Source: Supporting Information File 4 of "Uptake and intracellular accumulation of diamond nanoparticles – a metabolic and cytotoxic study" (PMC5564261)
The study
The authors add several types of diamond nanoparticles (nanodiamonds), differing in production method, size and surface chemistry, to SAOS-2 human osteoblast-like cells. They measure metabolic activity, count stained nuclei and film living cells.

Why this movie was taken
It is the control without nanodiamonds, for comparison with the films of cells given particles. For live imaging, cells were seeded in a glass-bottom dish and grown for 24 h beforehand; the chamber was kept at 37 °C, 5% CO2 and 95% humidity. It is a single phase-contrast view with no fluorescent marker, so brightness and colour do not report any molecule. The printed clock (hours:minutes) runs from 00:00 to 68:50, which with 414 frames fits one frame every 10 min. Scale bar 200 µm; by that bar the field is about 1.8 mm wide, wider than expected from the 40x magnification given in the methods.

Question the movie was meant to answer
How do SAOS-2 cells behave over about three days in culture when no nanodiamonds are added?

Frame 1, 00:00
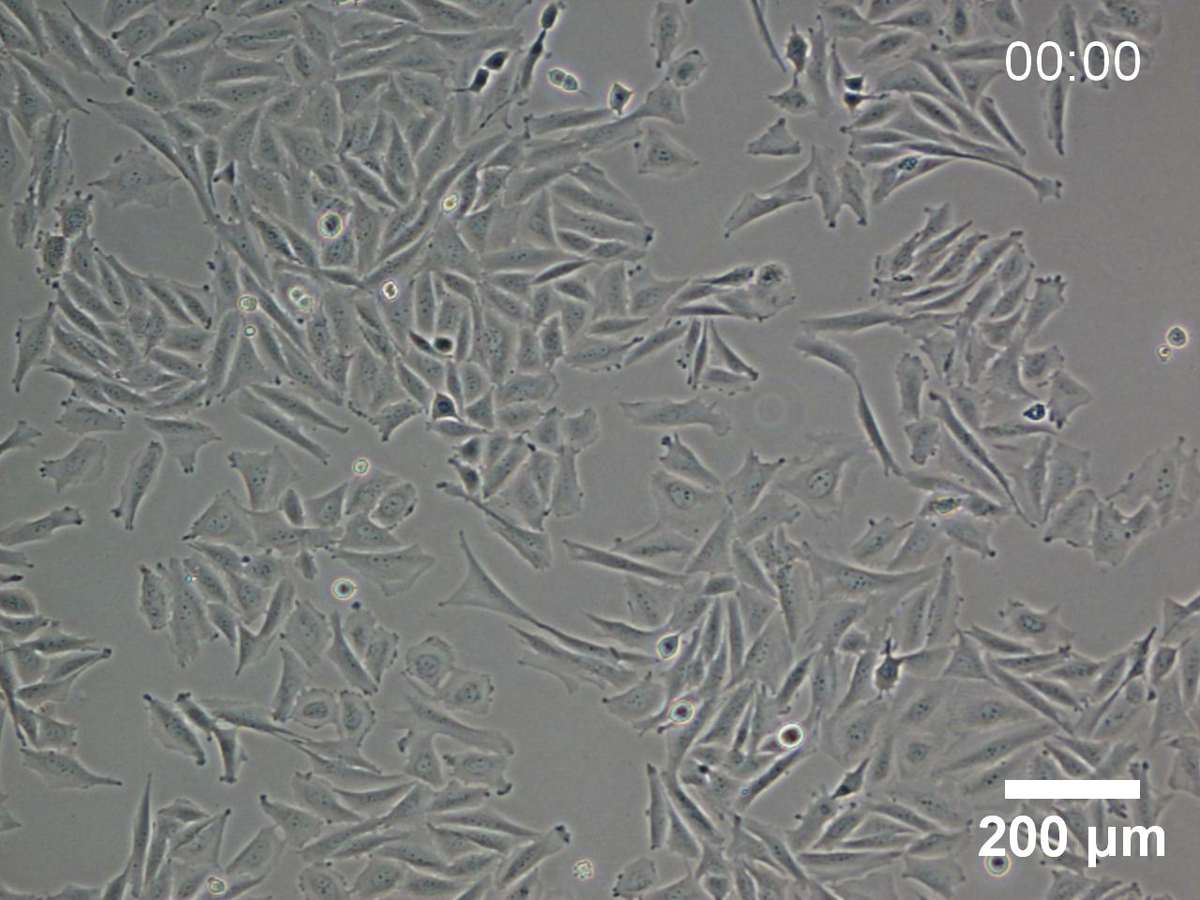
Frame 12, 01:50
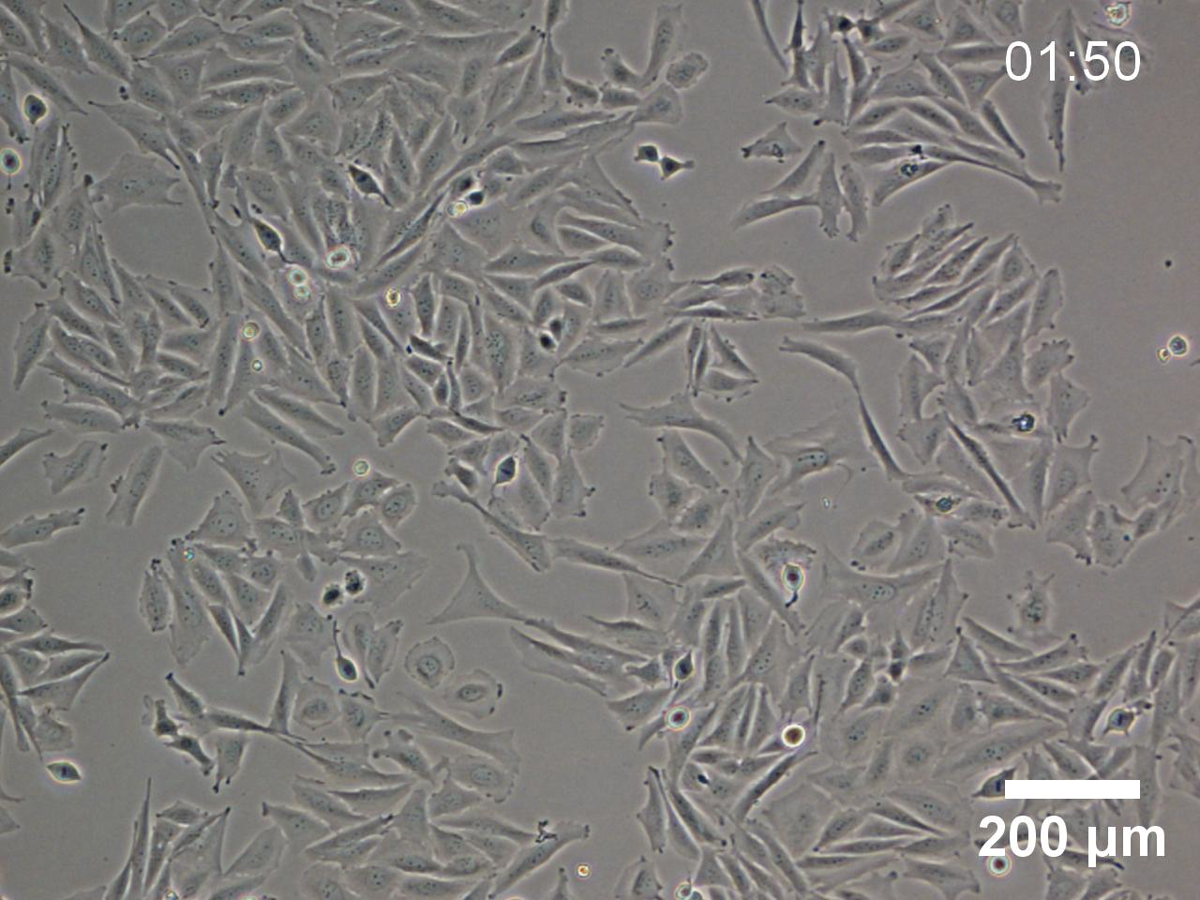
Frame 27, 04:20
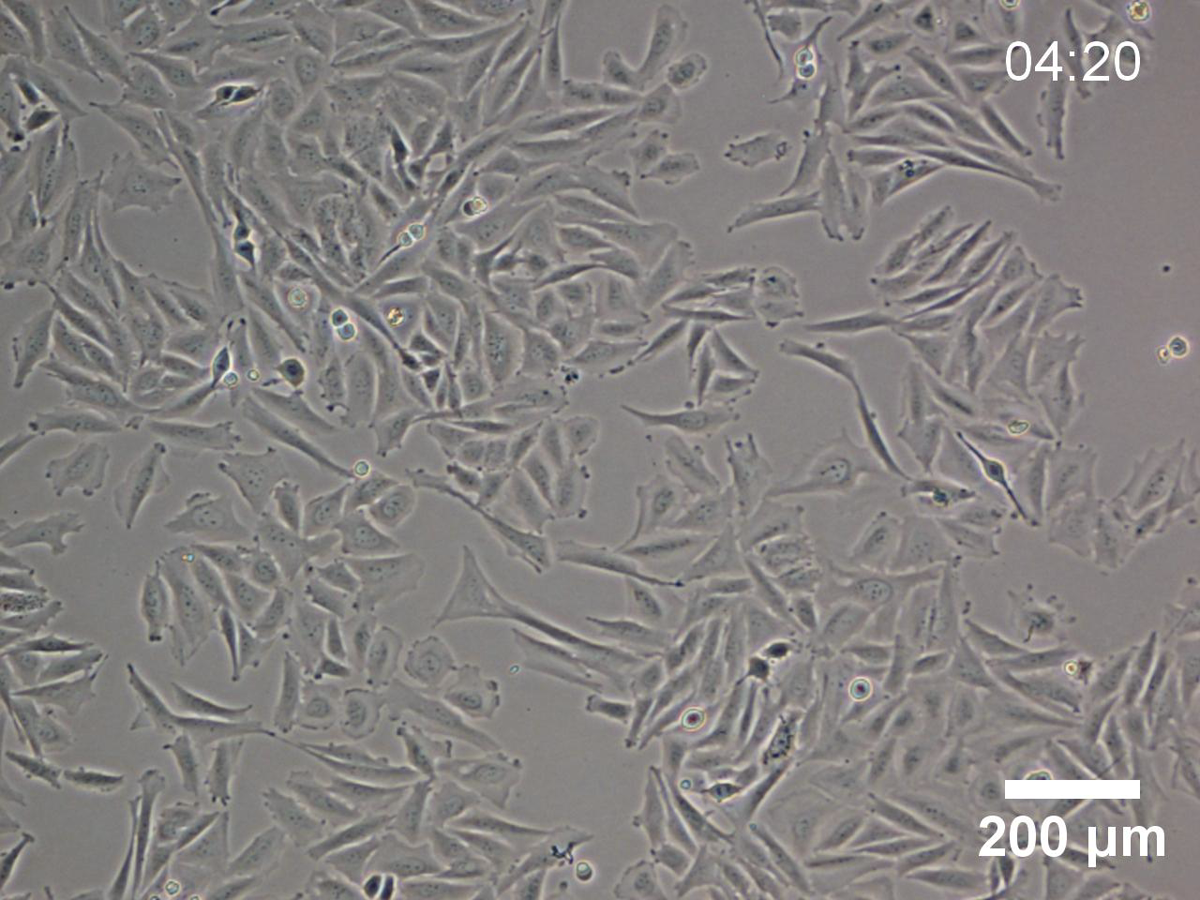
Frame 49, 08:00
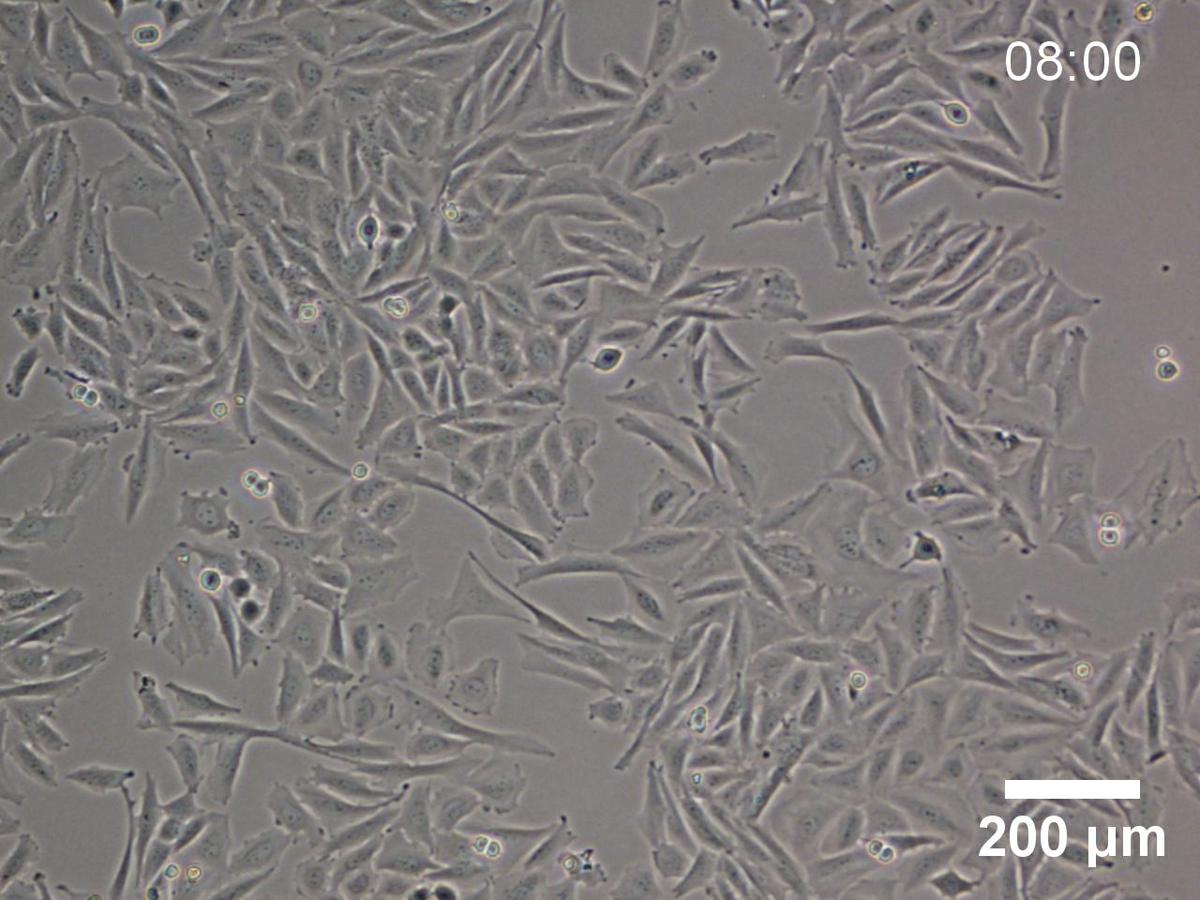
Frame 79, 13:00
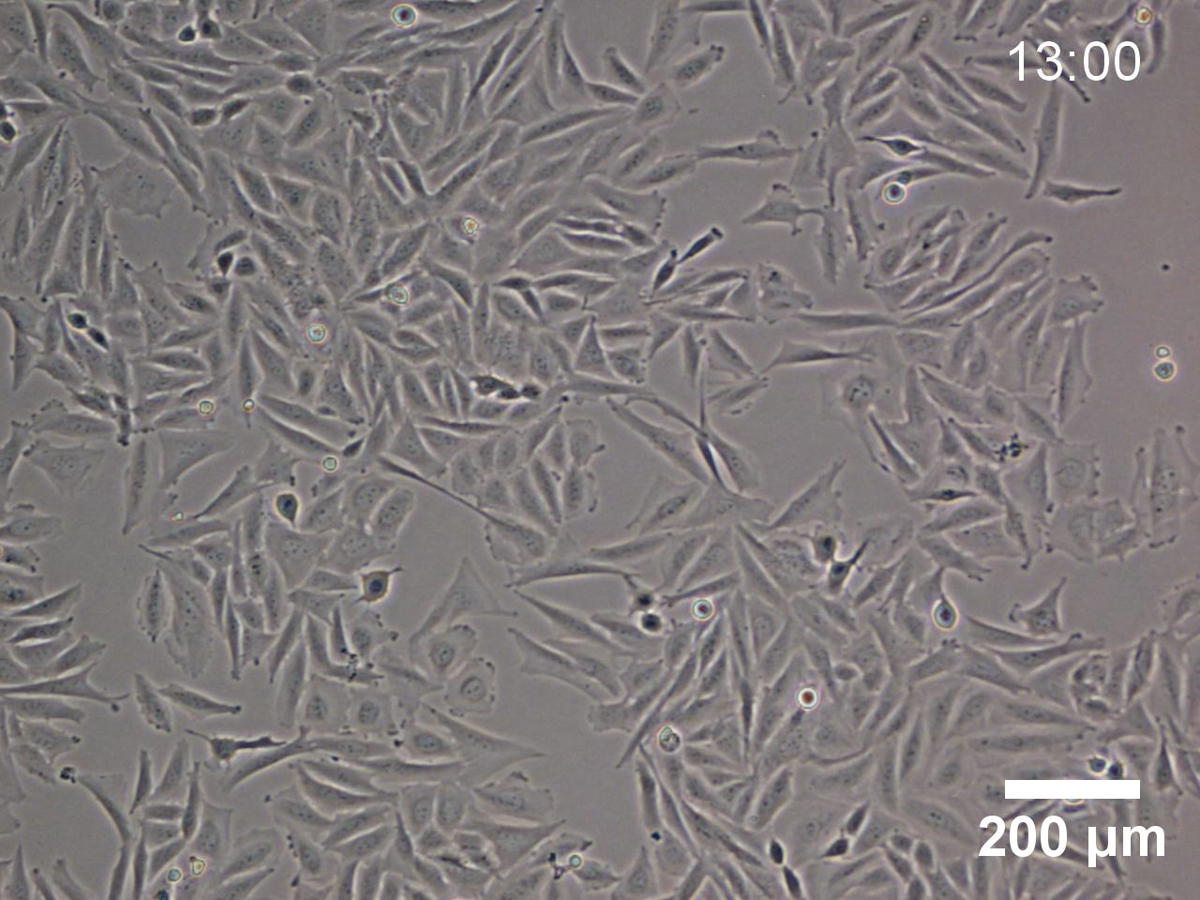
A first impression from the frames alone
A broad cell with prominent nucleoli appears to stay flat and undivided for most of the film, and a broad cell at that spot finally rounds and blebs. The sampled close-ups show a broad, flat cell with a clear nucleus and dark nucleoli at nearly the same place from 00:00 to about 63:50, while smaller neighbours divide repeatedly. By 57:00 to 63:50 two such nuclei lie side by side there, belonging either to one binucleate cell or to two neighbours. A round cell occupies that position at 66:50 and a blebbed cluster at 68:50. If this is one cell, it is a very slow or non-cycling subpopulation that enters rounding late and dies, a link the notes do not make. Tetraploid, binucleate or senescent-like state is inference; contact sheets do not prove continuous identity.

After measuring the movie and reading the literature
Some undivided flat cells finally round and die
In an untreated bone-cancer culture, four large flat cells were followed for 63 hours or more without dividing; two of them then rounded up and burst within 3-5 hours, two were still flat when last seen, and other large flat cells in the same film divided normally.

What cannot be tested comes first: the film has no DNA, spindle or senescence label, so mitosis, ploidy and senescence are inferences, and broad cells were picked by eye, not censused.

The first reader saw a broad cell persist at one spot and suspected it finally rounded and died. Followed closely, the spot holds four touching broad cells, and the story splits between two of them. The right-hand cell, A, stays flat and undivided for 69 hours. The left-hand cell, C, drifts against A, stays flat for about 66 hours, rounds at 65:50 and blebs at 68:30. The two late nuclei are these two bordered neighbours, so the binucleate reading fails. The link from long flat life to late rounding and death is right for C and wrong for A.

The other two cells were overlooked. B rounds at 19:50 and D at 24:30; each stays a smooth sphere for about 7-9 hours and bursts undivided. Thus 0 of 4 cells in the patch divided and 3 of 4 died. At a second site a giant cell repeats C's course, flat for 63 hours and then round for about 4.5 hours before blebbing, while its neighbour stays flat. Of 4 cells seen flat for 63 hours or more, 2 rounded and died.

Broad shape is not the cause. A broad cell beside the patch divides within about 40 minutes of rounding and its daughter divides 34 hours later, and 4 of 4 broad cells in a nearby group divide. Overall 5 of 11 chosen broad cells divided.

The best explanation is death in a prolonged, failing mitosis (0.6; about even for C). At least 7 cells stayed round for about 3-7 hours and still divided, so long rounding is not simply apoptosis. Among listed long roundings, 8 of 8 lasting 7.2 hours or more ended in death, but one long track with a division-like end was left out, 5 of 13 deaths overlap the divisions, other short deaths were omitted, and no plate was seen in B, C or D.

The particle films cannot test this. The source text scores fates only in those films and does not describe the control's; Figure 5 shows no fates. The nearest work already ties long mitosis to death in Saos-2 under replication stress. Left as new is a two-cell example in an untreated control, a useful caution when rounded or dead cells are blamed on treatment.

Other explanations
One binucleate cell: rejected; two bordered cells from frame 1, only one rounds; 0.03.
Replacement by an immigrant: unlikely, followed every 4-7 frames, but by eye and with C partly hidden for a time; 0.05.
Apoptosis from interphase with rounding as first step: not excluded, strongest for C (2.7 h, no plate); against it are hours of unblebbed sphere in B and D and at least 7 equally long roundings that divide; 0.3.
Broad cells as a non-cycling class: rejected, 5 of 11 divide.
Senescence with no further mitosis: fits A and H up to the end of view only; no marker, not separable from a slow cycle.
Light or medium stress lengthening mitosis: untested plausible contributor; long roundings of dividing cells occur from about hour 3 onward, which does not look like purely late damage.
Clustering by chance: fully possible with one patch of four.

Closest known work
Nearest: PMC6748914 (passages opened): replication stress causes mitotic arrest and mitotic death by transmitted-light live imaging up to 65 h, including p53-null Saos-2 given aphidicolin; longer mitosis goes with death. Same: cell line, method, duration-death link. Differs: drug-induced; the passages read do not follow very long interphase into death. Its untreated Saos-2 baseline (Supplementary Fig. 2) was not seen and could already contain such deaths.
PMC3006339 (passages opened): slippage and death compete in Kinesin-5-inhibited cells; other lines, drug.
PMC11711630 (passages opened): polyploid p53/RB-defective cells after Aurora B inhibition delay in mitosis and often fail to divide; other lines, drug.
PMC10380821 (search abstract only): giant, sometimes senescent-like cells are typical of tumour lines.
Left as new: only an untreated SAOS-2 example, 2 cells, of over 63 h flat followed by rounding and death.

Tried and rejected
Ring detectors: first versions too loose or without output; the closed-ring version recovered B, C, D and G, already known by eye, but also merges neighbours, daughters and debris. 'Broad predicts non-division' was tested and failed (5 of 11 divide). Binucleate reading rejected. Nuclear growth inspected at high zoom but not measured, edges too soft. No claim on size of the rounded cell against fate. Particle films abandoned as confounded. The test in a check used a hand-copied, unblinded list with omissions stated above; only its counts are kept, as description.

